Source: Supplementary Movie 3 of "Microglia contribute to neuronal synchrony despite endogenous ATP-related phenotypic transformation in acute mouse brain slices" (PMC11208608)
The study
The authors cut living brain slices from mice, keep them for hours in oxygenated artificial cerebrospinal fluid, and ask how microglia, the brain's resident immune cells, behave after cutting and how they relate to neuronal activity.

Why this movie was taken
It follows individual microglia over time in living slices, alongside measurements on slices fixed at set times. The mice are CX3CR1+/GFP reporters, whose microglia express GFP (shown in greyscale); no drug treatment is stated. The six panels (two rows of three) show individual microglia as maximum intensity projections of confocal stacks in XY view. According to the methods, slices were 300 µm thick, from 80-day-old mice, continuously perfused, with a stack (1 µm steps) every 20 min for 6 h. The printed clock runs from 00:00 to 06:00 h; its zero is about 1 h after slice preparation. The brain region of each cell is not stated. Scale bar 10 µm.

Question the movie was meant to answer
What, if anything, happens to the shape of individual microglia during the hours after a slice is cut, and does it differ between cells?

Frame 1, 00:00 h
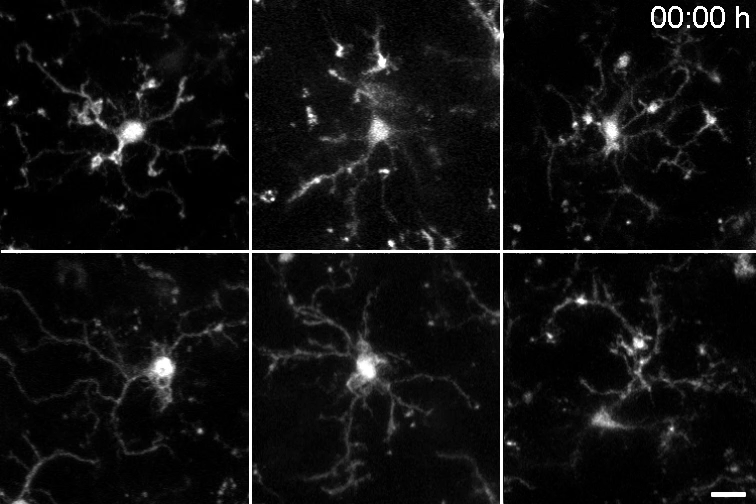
Each panel follows one microglial cell, filled with GFP because the CX3CR1 locus is active in these cells. In intact brain, a microglia holds a small soma fairly still while its branched processes keep extending and retracting on actin and microtubules, sampling synapses and extracellular fluid. Processes sense ATP and ADP, largely through P2Y12 receptors, and converge on damage. Slicing severs cells and vessels and releases such signals throughout the tissue, so the experiment asks whether these cells hold their surveying shape over the following hours or remodel, and whether they do so alike.

About an hour after cutting, all six cells still have processes, but they already differ. The lower left and lower middle cells send long, thin, branching arms far from compact somata, close to the surveying form. The upper left cell carries thicker, bulb-tipped or hooked processes and ring-like folds near its soma, and the lower left cell also has small rings beside its soma; these could be phagocytic cups or vacuoles, probably an early injury response. The upper middle cell looks sparse and uneven, though parts may lie outside the projected depth. With no pre-cut image, I cannot tell how much slicing has already changed them.

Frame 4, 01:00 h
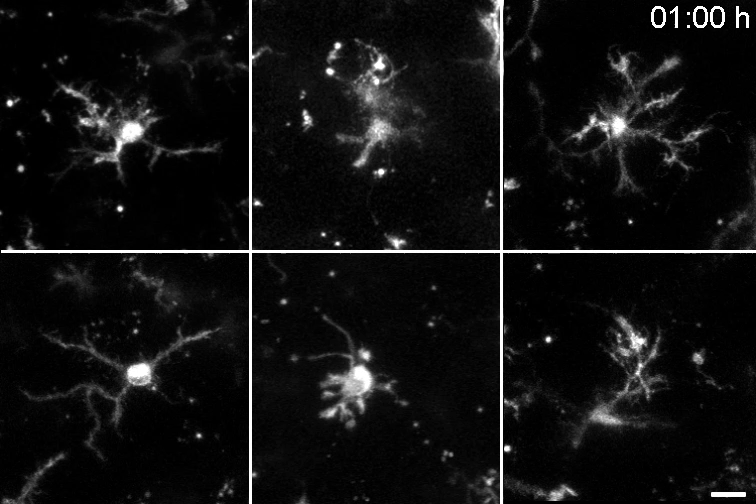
All six microglia are pulling in their arbors, so the surveying shape is being lost within about two hours of slicing, at different rates. The lower middle cell changes most: its long arms shorten over successive time points, then it collapses between 00:40 and 01:00 to blunt lobes on one side of the soma and a couple of thin arms. The lower left and upper right cells keep several primary branches, now shorter and straighter, with fine projections on some. Fading alone does not explain this, since somata stay bright and arms shorten from their tips.

Retraction probably reflects actomyosin contraction and microtubule disassembly. Diffuse ATP and its breakdown product adenosine are plausible triggers, since adenosine A2A signalling drives retraction in activated microglia.

The lower left soma has also shifted several micrometres while nearby debris stays put, suggesting the cell body is moving. Its perisomatic rings have gone, so they were transient, but this does not show that anything was engulfed.

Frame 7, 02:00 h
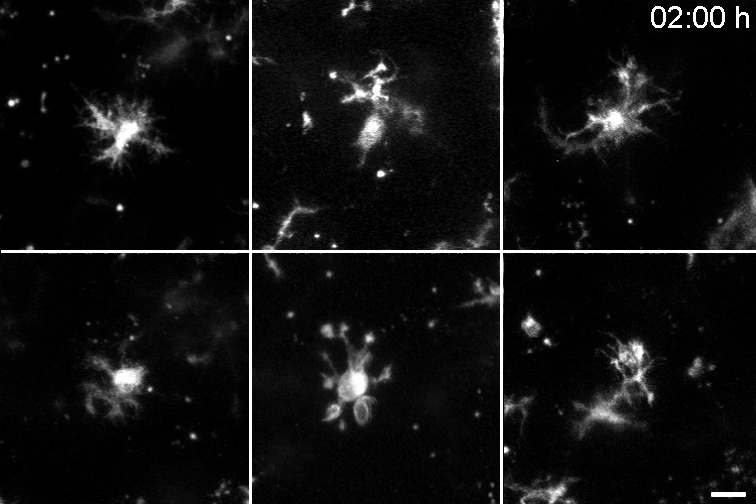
Retraction continues, but the microglia now take different routes. The lower left cell loses its long arms quickly: one shortens by about 11 µm, from roughly 27 to 16 µm from the soma centre, between 01:00 and 01:20 and leaves a blunt, thickened stump, as expected if cytoplasm is drawn back rather than shed as fragments. By 02:00 mainly a one-sided tuft remains. The upper left cell becomes compact and bushy with fine projections. The upper right cell withdraws several arms but keeps a long curved one, becoming asymmetric.

The lower middle cell shows that collapse is not an endpoint. Its last thin arms are gone by 01:20, then it extends stalked, bulb-ended processes, and a hollow, roughly 5 by 8 µm cup-like structure is clear beside the soma by 02:00. This probably reflects actin-driven membrane ruffling or phagocytic cup formation, though cargo is unlabelled and a vacuole is possible. The lower right cell withdraws the last of its long curved arm and compacts its upper branches. The upper middle cell loses the arms on one side of its soma, while branches on the other side thicken and brighten, an early sign of one-sided rebuilding.

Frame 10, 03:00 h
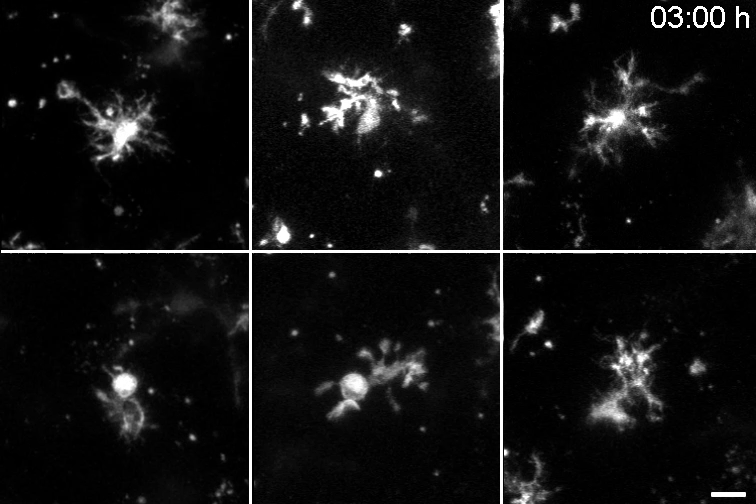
The microglia have moved from mainly withdrawing arms to rebuilding them, as short-lived protrusions rather than the old surveying arbor. The lower middle cell shows the turnover best: its cup shrinks by 02:20 and is gone by 02:40. A lobed arm grows on one side, then retracts between 02:40 and 03:00 while a broad branched arm on another side dominates. Its soma stays put, so this is repolarisation, not migration. Actin assembly at a new front, probably Rac- and Arp2/3-driven, with contraction elsewhere would explain it. The cup's brief life fits a membrane fold, though engulfment is not excluded.

The lower left cell follows a related course later: its soma rounds up by 02:40 and its tuft resolves into a hollow loop. The upper left cell extends an arm with a ring-shaped tip about 20 µm from its soma, and the upper right cell loses its long curved arm but extends another. The upper middle cell grows thick, knobby branches, and its soma starts to shift toward them, by about 3 µm, while nearby debris holds still. The lower right cell's branches change little, but its dim soma also edges about 2.5 µm toward them. In these two cells rebuilding and cell-body movement thus go together, probably because the new arms grip the tissue and pull.

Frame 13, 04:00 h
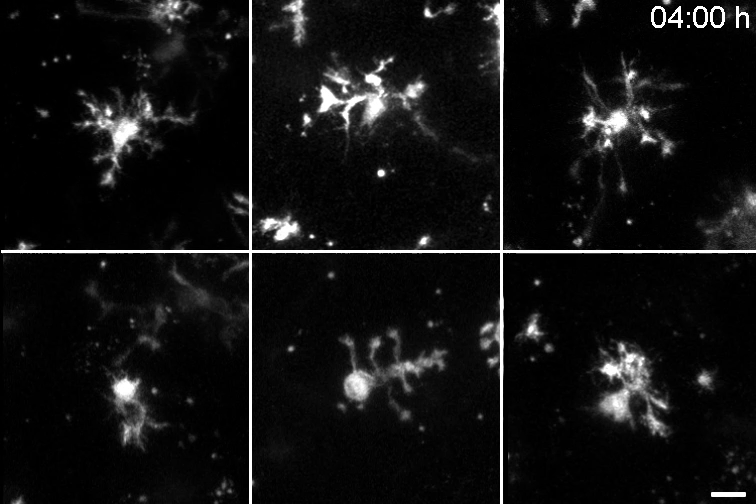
The microglia are still remodelling, and several now send out longer arms while withdrawing others, so the cells stay motile rather than settling into a retracted state. The upper middle soma itself moves about 4 µm further into its thick branches, past steady debris, and the lower right soma creeps about 2.5 µm toward its own; anchored arms are probably pulling the cell bodies. In the upper right cell the long arm shortens after 03:20 as thin arms grow on the opposite side, one advancing about 10–12 µm between 03:40 and 04:00, roughly 0.5–0.6 µm/min, to end beside a debris spot. That pace is plausible for actin- and microtubule-supported extension. The upper left cell loses its ring-tipped arm by 03:20, sends a bulb-tipped one the same way by 03:40, withdraws that too, then trades much of its fine fringe for fewer, thicker branches.

The lower middle cell drops the crescent beneath its soma by 03:20 and the arm behind it by 03:40, leaving bulb-tipped stalks, most along one main branch. Its soma barely moves, so it is polarised without migrating. The lower left cell's loop persists, still hollow and about 7 µm across, as spiky branches grow around it, so it outlasts the lower middle cell's cup; a stable fold, joined branches or enclosed unlabelled material would all fit. Faint processes now meet the lower left soma and run near the upper middle cell; either may belong to a neighbour.

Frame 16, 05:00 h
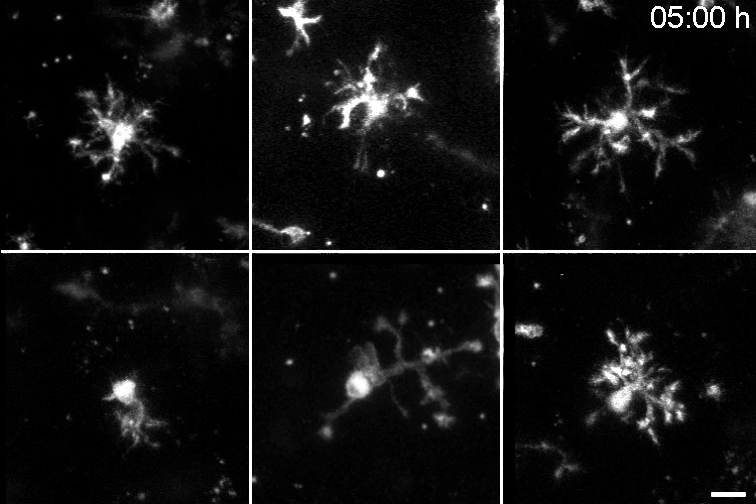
The microglia are diverging further: some spread arms around the soma again, while others stay polarised. The upper right cell loses its long thin arm by 04:20, then extends forked branches on several sides until 05:00, making it more evenly ramified. This probably reflects actin-driven branching with microtubules supporting the arms that persist, perhaps as injury signals become less directional. It could be a partial return to surveying or another transient shape. The lower right cell also opens its crowded branches outward, and its soma keeps drawing closer to their base. The upper middle soma, by contrast, has stopped moving.

The lower middle cell becomes more bipolar. Its main arm grows from about 26 to nearly 40 µm by 04:40, then holds, and a bulb-tipped arm opposite lengthens by 05:00. A long stalk seen at 04:20 is gone by 04:40, when comb-like curved ridges appear; these could be ruffles, or one moving edge caught at successive depths of the stack. A hollow fold lies beside the soma at 05:00, so membrane folding does recur. The soma stays put.

The lower left cell keeps a one-sided tuft. The faint forked process that met its soma at 04:00 fades by 04:40 and is gone by 05:00, so even if it was the cell's own, the regrowth did not last. The faint process near the upper middle cell persists apart from that cell's changing branches, supporting a neighbour's origin.

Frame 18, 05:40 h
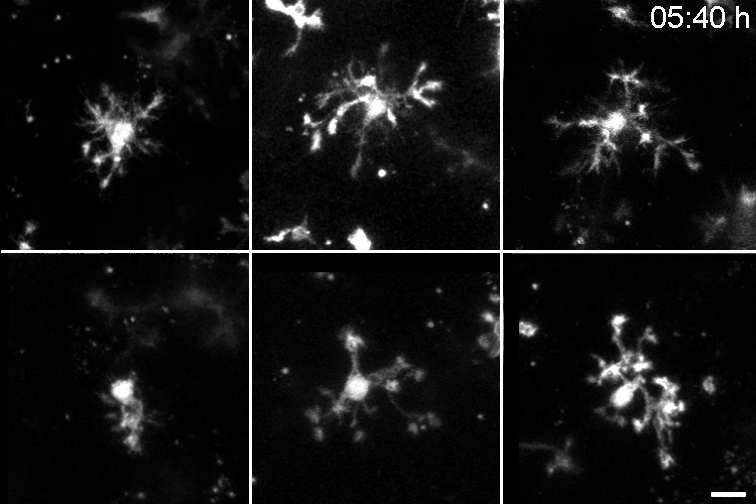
The microglia still rebuild their arms within 20 min, and the lower middle cell now gives up its polarity. Its main arm shortens from nearly 40 to about 22 µm by 05:20, when the opposite arm is replaced by a rounded lobe at the soma. By 05:40 the lobe and hollow fold are gone and bulb-tipped stalks radiate on several sides. Its polarity over the preceding hours was therefore a passing state, not a commitment to move. Actin-driven fronts probably compete for shared cytoskeleton and membrane, with none stabilised by a lasting cue.

The lower right cell resolves its dense bush into two clusters by 05:20, then into fewer, thicker arms, two ending in bulbs about 22 µm from the soma. The upper middle cell spreads outward, one arm lengthening and forking. The upper right cell loses some side branches but keeps arms on several sides. The upper left cell stays bushy, and the lower left cell keeps its one-sided tuft, with the ring still visible beside its soma.

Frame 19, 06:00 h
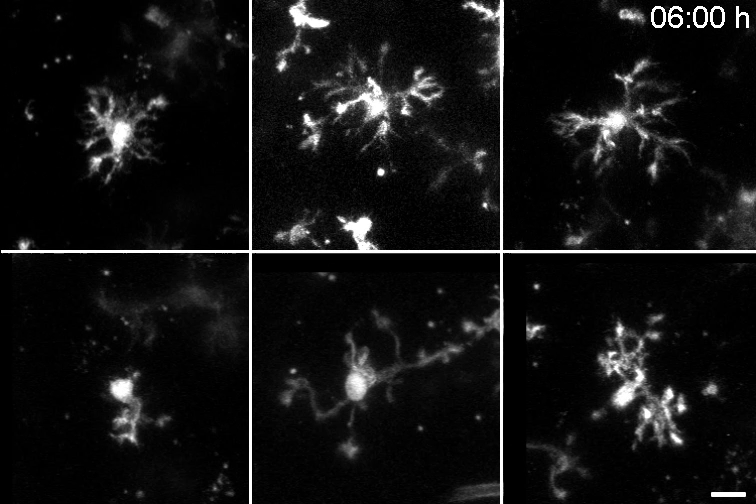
At the end of the recording the microglia are still remodelling, with no shared final shape. The lower middle cell changes most: within 20 min its stubby stalks give way to a long knobby arm about 45 µm from the soma, reaching cells at the field edge, plus a curved bulb-tipped arm opposite and thinner ones elsewhere. If the long arm is all its own, it gained about 25 µm, over 1 µm/min, fast but plausible for actin-driven extension with microtubule support. A neighbour's process meeting it could account for part. The soma stays put.

The upper right cell carries forked, finely fringed branches on several sides, regaining side branches, so its spread-out form holds while individual branches turn over. The lower right cell pulls its bulb-tipped arms back into two dense clusters. The upper left cell stays bushy, and the lower left cell keeps its one-sided tuft, with a short side branch.

Over six hours, early retraction thus led to persistent, cell-specific remodelling, probably reflecting local cues and internal state.

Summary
Microglia in intact brain survey tissue with fine, motile processes supported by actin and microtubules. Slicing releases damage signals such as ATP, to which microglia are known to respond. At 00:00, about an hour after cutting, all six cells still had processes, most clearly long and branched in the lower left and lower middle cells. By 02:00 most arbors had been withdrawn, with projected process length down by roughly 45–65% in every cell: the upper left cell was bushy, the lower left cell kept a one-sided tuft, and the lower middle cell, after collapsing by 01:00, already bore bulb-ended stalks and a cup-like fold. From about 02:00 most cells built new, thicker arms and often withdrew them within 20–40 min. By 05:00–06:00 the upper right and upper middle cells had branches on several sides, the lower middle cell had long knobby arms, and the lower left cell remained compact. Somata differed too: the lower left, upper middle and lower right ones moved several micrometres, the others about 4 µm or less. Actomyosin contraction followed by competing actin-driven protrusions probably explains the sequence, but neither cytoskeleton nor signals were imaged.

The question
Yes, shape changes strongly, and it differs between cells. Withdrawal of the original arbor was shared (00:00 to 02:00), but its timing, the intermediate shapes and the later rebuilding were not: compare the lower middle, upper right and lower left cells at 02:00, 04:00 and 06:00. None visibly regained its starting thin, branched arbor. The movie answers clearly for these six cells, but only partly for microglia in slices generally. Separate work on fixed hippocampal slices found fewer microglial branches after 4 h [PMC11604457], which agrees with lasting change. The flat projection hides depth: in side views from the study's companion movies (Supplementary Movies 1 and 2), microglia send thick arms toward the cut surface, and in Movie 1 the soma follows, so some apparent withdrawal here could be redirection in depth. There is no pre-cut image or uncut control, the six cells may not be representative, and their region and depth are unstated. The movie cannot separate cutting from perfusion, time ex vivo or repeated illumination as causes, nor show any link to neuronal activity.

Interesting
First, three somata moved toward their own arms. The lower left one went about 11 µm by 02:00 as its long arms shortened, then only about 3 µm more; the upper middle one went about 6 µm between 02:20 and 04:00, into newly thickened branches. Both shifts are fairly certain because debris held still. The lower right one moved about 9 µm over the recording, less certainly because tissue there also deformed. Anchored arms may have pulled them, which is a guess. Blebbistatin, or laser-cutting the arms, should reduce the movement.

Second, the lower middle cell repeatedly made bulb-ended stalks and hollow folds, including a cup at 02:00 that was gone by 02:40, whereas the lower left cell's hollow loop, clear by 03:00, lasted past 04:00. These could be phagocytic cups, macropinocytic ruffles, joined branches or swollen tips. I am sure their lifetimes differ, but not what they do. An F-actin reporter with labelled debris and fluorescent dextran would distinguish these.

Third, the upper right cell rebuilt forked branches on several sides by 05:00 and largely kept them at 06:00, despite some loss at 05:40. This could be partial recovery of surveillance or a different reactive state; my confidence is low. Longer imaging, laser-injury tests of process chemotaxis, and P2Y12 or A2A blockade would help decide.

